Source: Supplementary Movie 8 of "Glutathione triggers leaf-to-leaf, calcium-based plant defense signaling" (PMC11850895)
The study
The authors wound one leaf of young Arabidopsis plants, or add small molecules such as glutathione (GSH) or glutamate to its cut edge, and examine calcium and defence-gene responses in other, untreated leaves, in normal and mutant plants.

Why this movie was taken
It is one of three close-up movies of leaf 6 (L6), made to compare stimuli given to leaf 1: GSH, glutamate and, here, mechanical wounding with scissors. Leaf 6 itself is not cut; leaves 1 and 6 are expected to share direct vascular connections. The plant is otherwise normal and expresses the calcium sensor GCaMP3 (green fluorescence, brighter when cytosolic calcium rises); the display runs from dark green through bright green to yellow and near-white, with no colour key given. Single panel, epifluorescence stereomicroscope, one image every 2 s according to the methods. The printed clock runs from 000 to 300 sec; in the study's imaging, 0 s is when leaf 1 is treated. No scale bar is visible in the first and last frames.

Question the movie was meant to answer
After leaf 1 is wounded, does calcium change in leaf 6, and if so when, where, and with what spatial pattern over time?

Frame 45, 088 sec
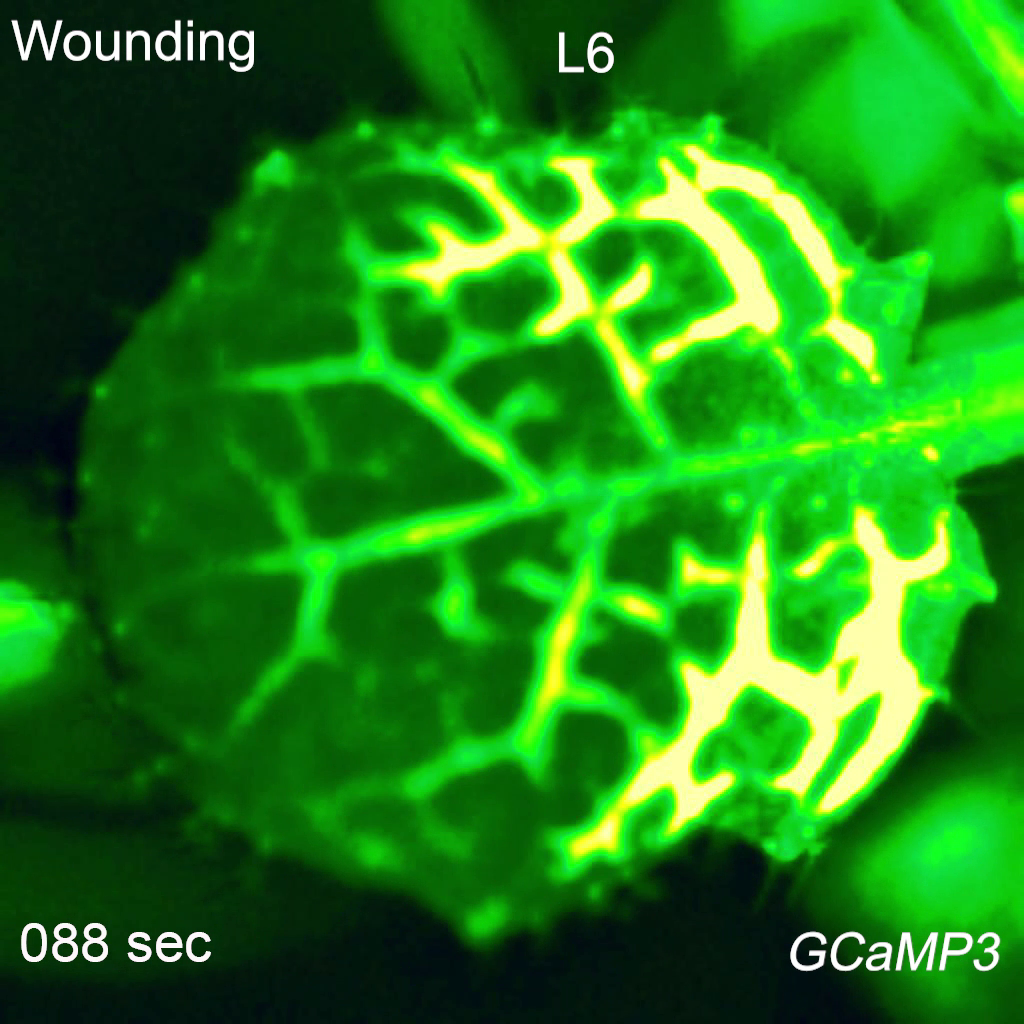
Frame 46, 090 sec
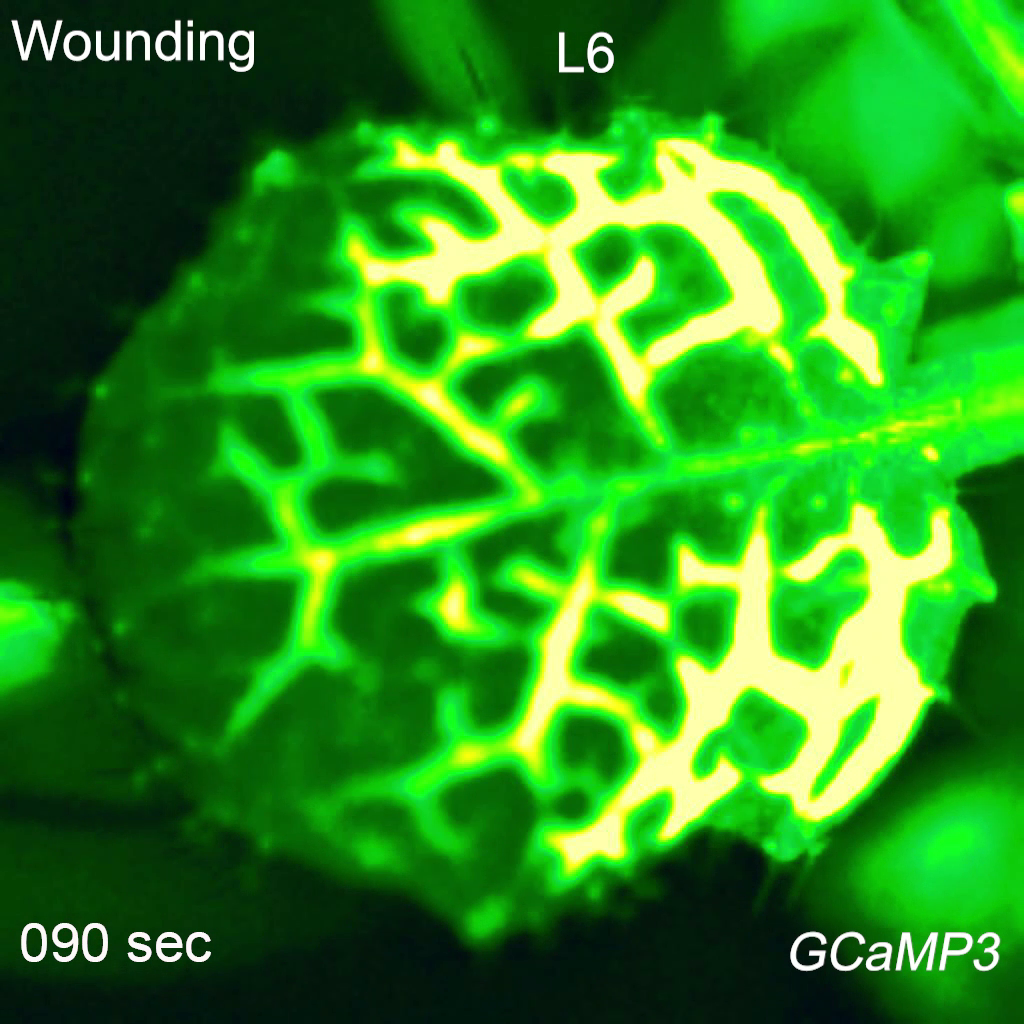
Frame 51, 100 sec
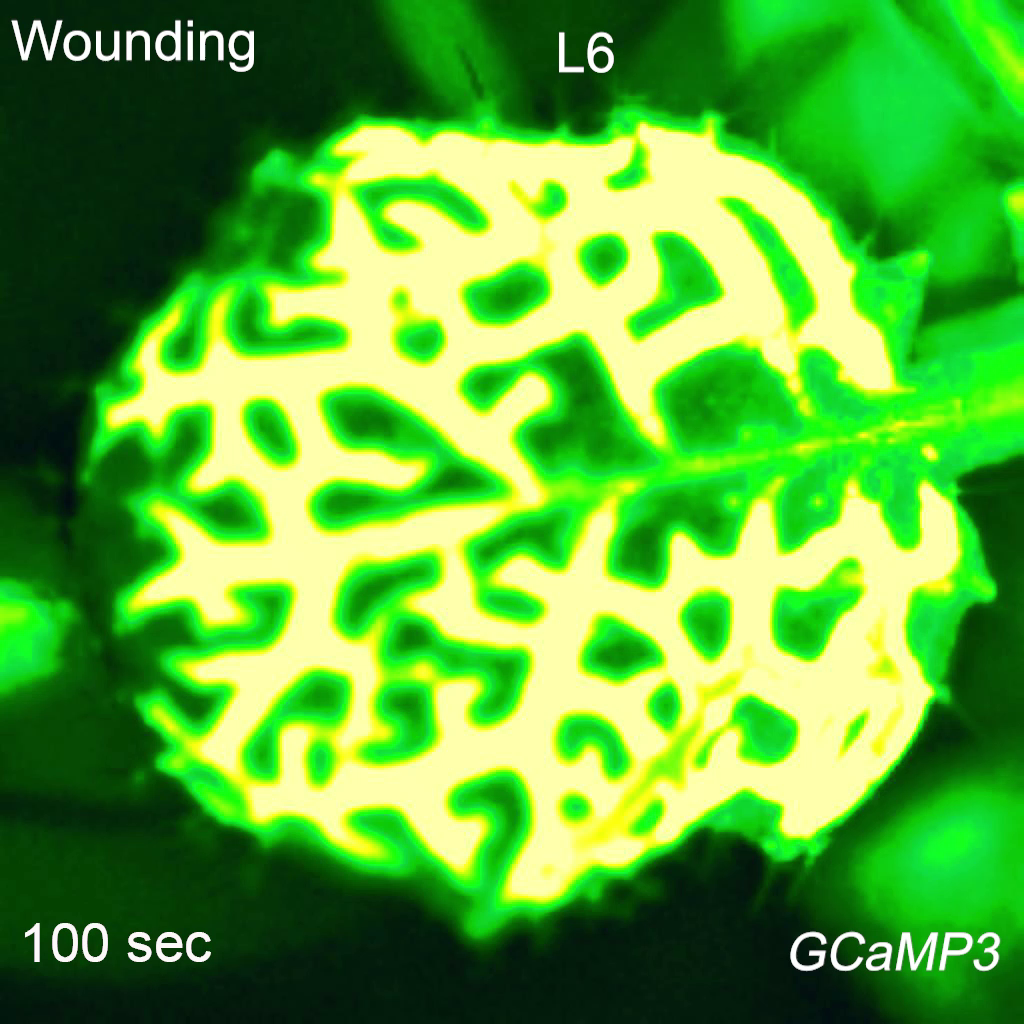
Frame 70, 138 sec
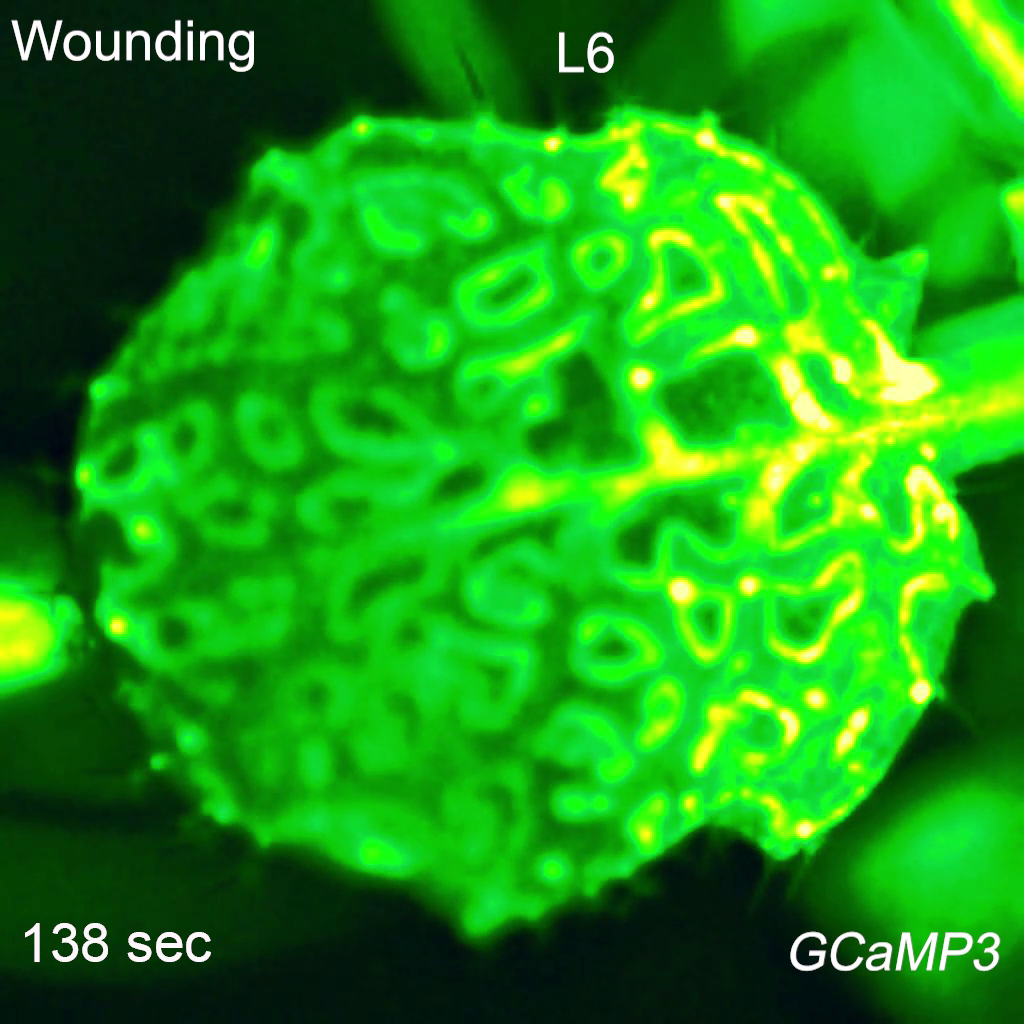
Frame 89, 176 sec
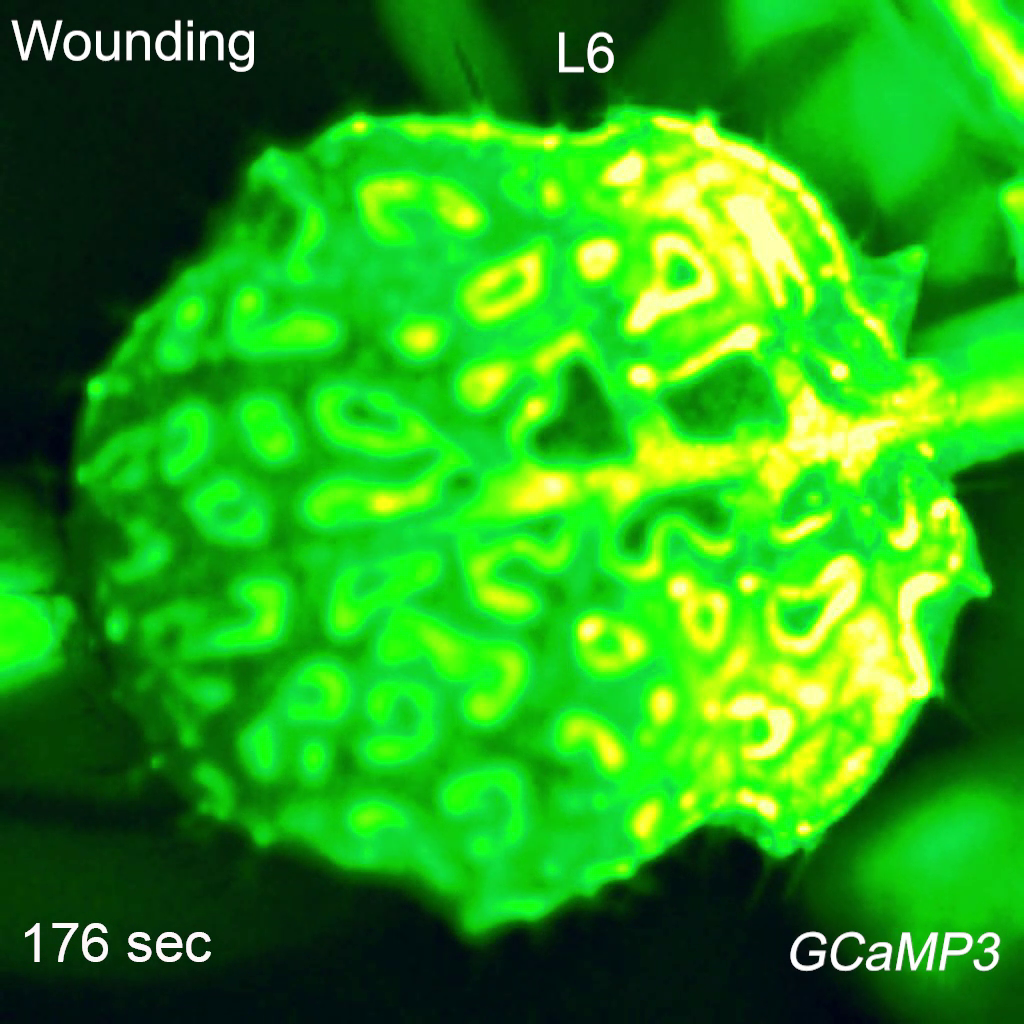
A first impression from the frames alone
The calcium front leaving the veins appears to stall around mesophyll islands, dims into rings, then restarts and closes inward. Seen: by about 102-110 s saturated bands surround dark islands. As the veins clear, many islands keep similar outlines as bright rings to about 138-144 s. Only then do the rings brighten, thicken and close into solid spots, through about 176 s. Inference: a single messenger diffusing steadily from veins should slow down but should not pause and then relight at the place it had reached. A stalled front followed by re-ignition suggests excitable or bistable mesophyll, a second pulse of vascular input, or a threshold crossed late. Saturation makes the early band look too wide, so part of the pause could be a display effect.

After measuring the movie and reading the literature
Wounding: distant leaf's calcium fades, then rises again
In this leaf, after another leaf was cut, calcium spread out of the veins, faded within about 30 s and then rose again, mostly as rings that closed inward over the patches between veins; a second wounded plant also faded and rose again, but starting at its veins.

First, what is missing: no test here shows the cause. Cutting the leaf 6 petiole at about 120 s, wounding glr mutants and unsaturated raw data would be needed. The ring-first restart, moreover, was not repeated in the one other wild-type wounding movie.

After leaf 1 is cut, calcium in leaf 6 floods the veins and neighbouring tissue by about 106 s. The reader saw this band stop around mesophyll islands, fade to rings and restart. I converted the ordered colours to an index and measured it by distance from each island's edge.

The fade and second rise are real: 21 of 21 islands dip and recover at their edge, 15 of 21 at 3 px inside. The stall is shorter than claimed. The front barely moves from about 106 to 116 s, but the measured edge shifts inward between 118 and 130 s, when clipping and scattered light make it uncertain. Six middle-to-basal islands are nearly continuous. The ring rises before the vein side in 21 of 21 islands, median 22 s, though slow decay of the first vein signal may inflate this.

Movie 2, wounding in another plant and almost unclipped, also fades and rises again in 13 of 13 islands, so saturation is not the cause. There the second rise starts at the veins and is earlier and stronger toward the base. With GSH, 0 of 22 islands dip; with glutamate, at most 4 of 23. Yet glutamate's averaged band also dims and partly rebrightens as islands close, and the dip test could miss slow dips, so specificity to wounding is only suggested. Wounded pad2-1 shows one network flash, with later brightening mainly along the midrib.

My reading is two successive calcium episodes, seen in 2 of 2 wild-type wounding movies; a second vascular input is the leading but unproven cause (about 0.5). Weak base-to-tip timing in Movie 8 (rho 0.15) and its ring-first restart speak against it. Desensitised tissue beside the veins or excitable mesophyll could explain the rings. A toy model rebrightened only with a second source, but lacked both features.

The source plots two phases after wounding (Fig. 1g, n=14) and one in pad2-1, without comment in passages I read; Supplementary Fig. 12 shows rings but discusses direction only. The nearest opened paper, Bellandi et al., describes a slowing wave leaving veins. New is only the spatial form of the second phase.

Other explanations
1. Clipping, glare or colour map as the whole story. For: about 32% near-clipped, scattered light inside islands; they explain part of the stall and band width. Against: ordered ramp, dip in 13 of 13 Movie 2 islands, unclipped. 0.05.
2. One messenger diffusing steadily into islands. For: GSH and Glu fronts, near-continuous fronts in six Movie 8 islands, and Glu's partial rebrightening on closure. Against: dip and recovery at a fixed position in 21 of 21 islands at d=-1 and in Movie 2. 0.12.
3. Excitable or bistable mesophyll, or a threshold crossed late, without new input. For: ring before vein in 21 of 21 islands, possibly inflated. Against: vein-first, base-graded second phase in Movie 2; no comparable pause with GSH. 0.25.
4. Two carriers or channel systems (fast then slow, or with a GSH-dependent second part). For: pad2-1 lacks the second mean rise (Fig. 1g). Against: pad2-1's first response is also weaker, so a lost second phase may only reflect a weaker stimulus; untested. Overlaps with the best explanation.
5. Drift, focus or lamp change. Drift at most 0.4 px; other, blurred leaves in view also fall and rise (231 at 102 s, 173 at 158 s, 216 at 298 s), which may be their own response or stray light, but ring and vein timing differ, so a lamp change does not explain it. 0.03.

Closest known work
Nearest: PMC9586480 (Bellandi 2022; opened, passages). Same: after wounding, glutamate or salt, a fast vascular wave and then a 'distal' calcium wave leaving veins into surrounding tissue, slowing with time, attributed to amino-acid diffusion. Differs: the passages read describe no fade and second rise at the same place.
PMC12411437 (opened, passages): CNGC2 and CNGC4 set how far calcium spreads from veins in systemic leaves after root wounding. Differs: maximal extent, not a second front.
PMC11850895 (source, opened): two-phase mean plotted in Fig. 1g, not discussed in passages read.
PMC5601289, PMC12054841: seen in search only, not opened.
Left as new: the spatial form of the second phase (rings closing inward in Movie 8, vein-first in Movie 2).

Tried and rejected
Colour-map contour artefact; drift; normalised half-maximum front as sole measure, unreliable when the ring is dim; fixed thresholds, which recede with dimming; single-source diffusion toy model, no rebrightening in 0 of 144 runs, kept only as weak support. Eight literature searches in all returned no title or opening describing ring relighting; they cover only open papers, titles and abstracts. Not run: correction of the vein-side onset for the decaying first peak, and per-island ridge analysis in Glu.

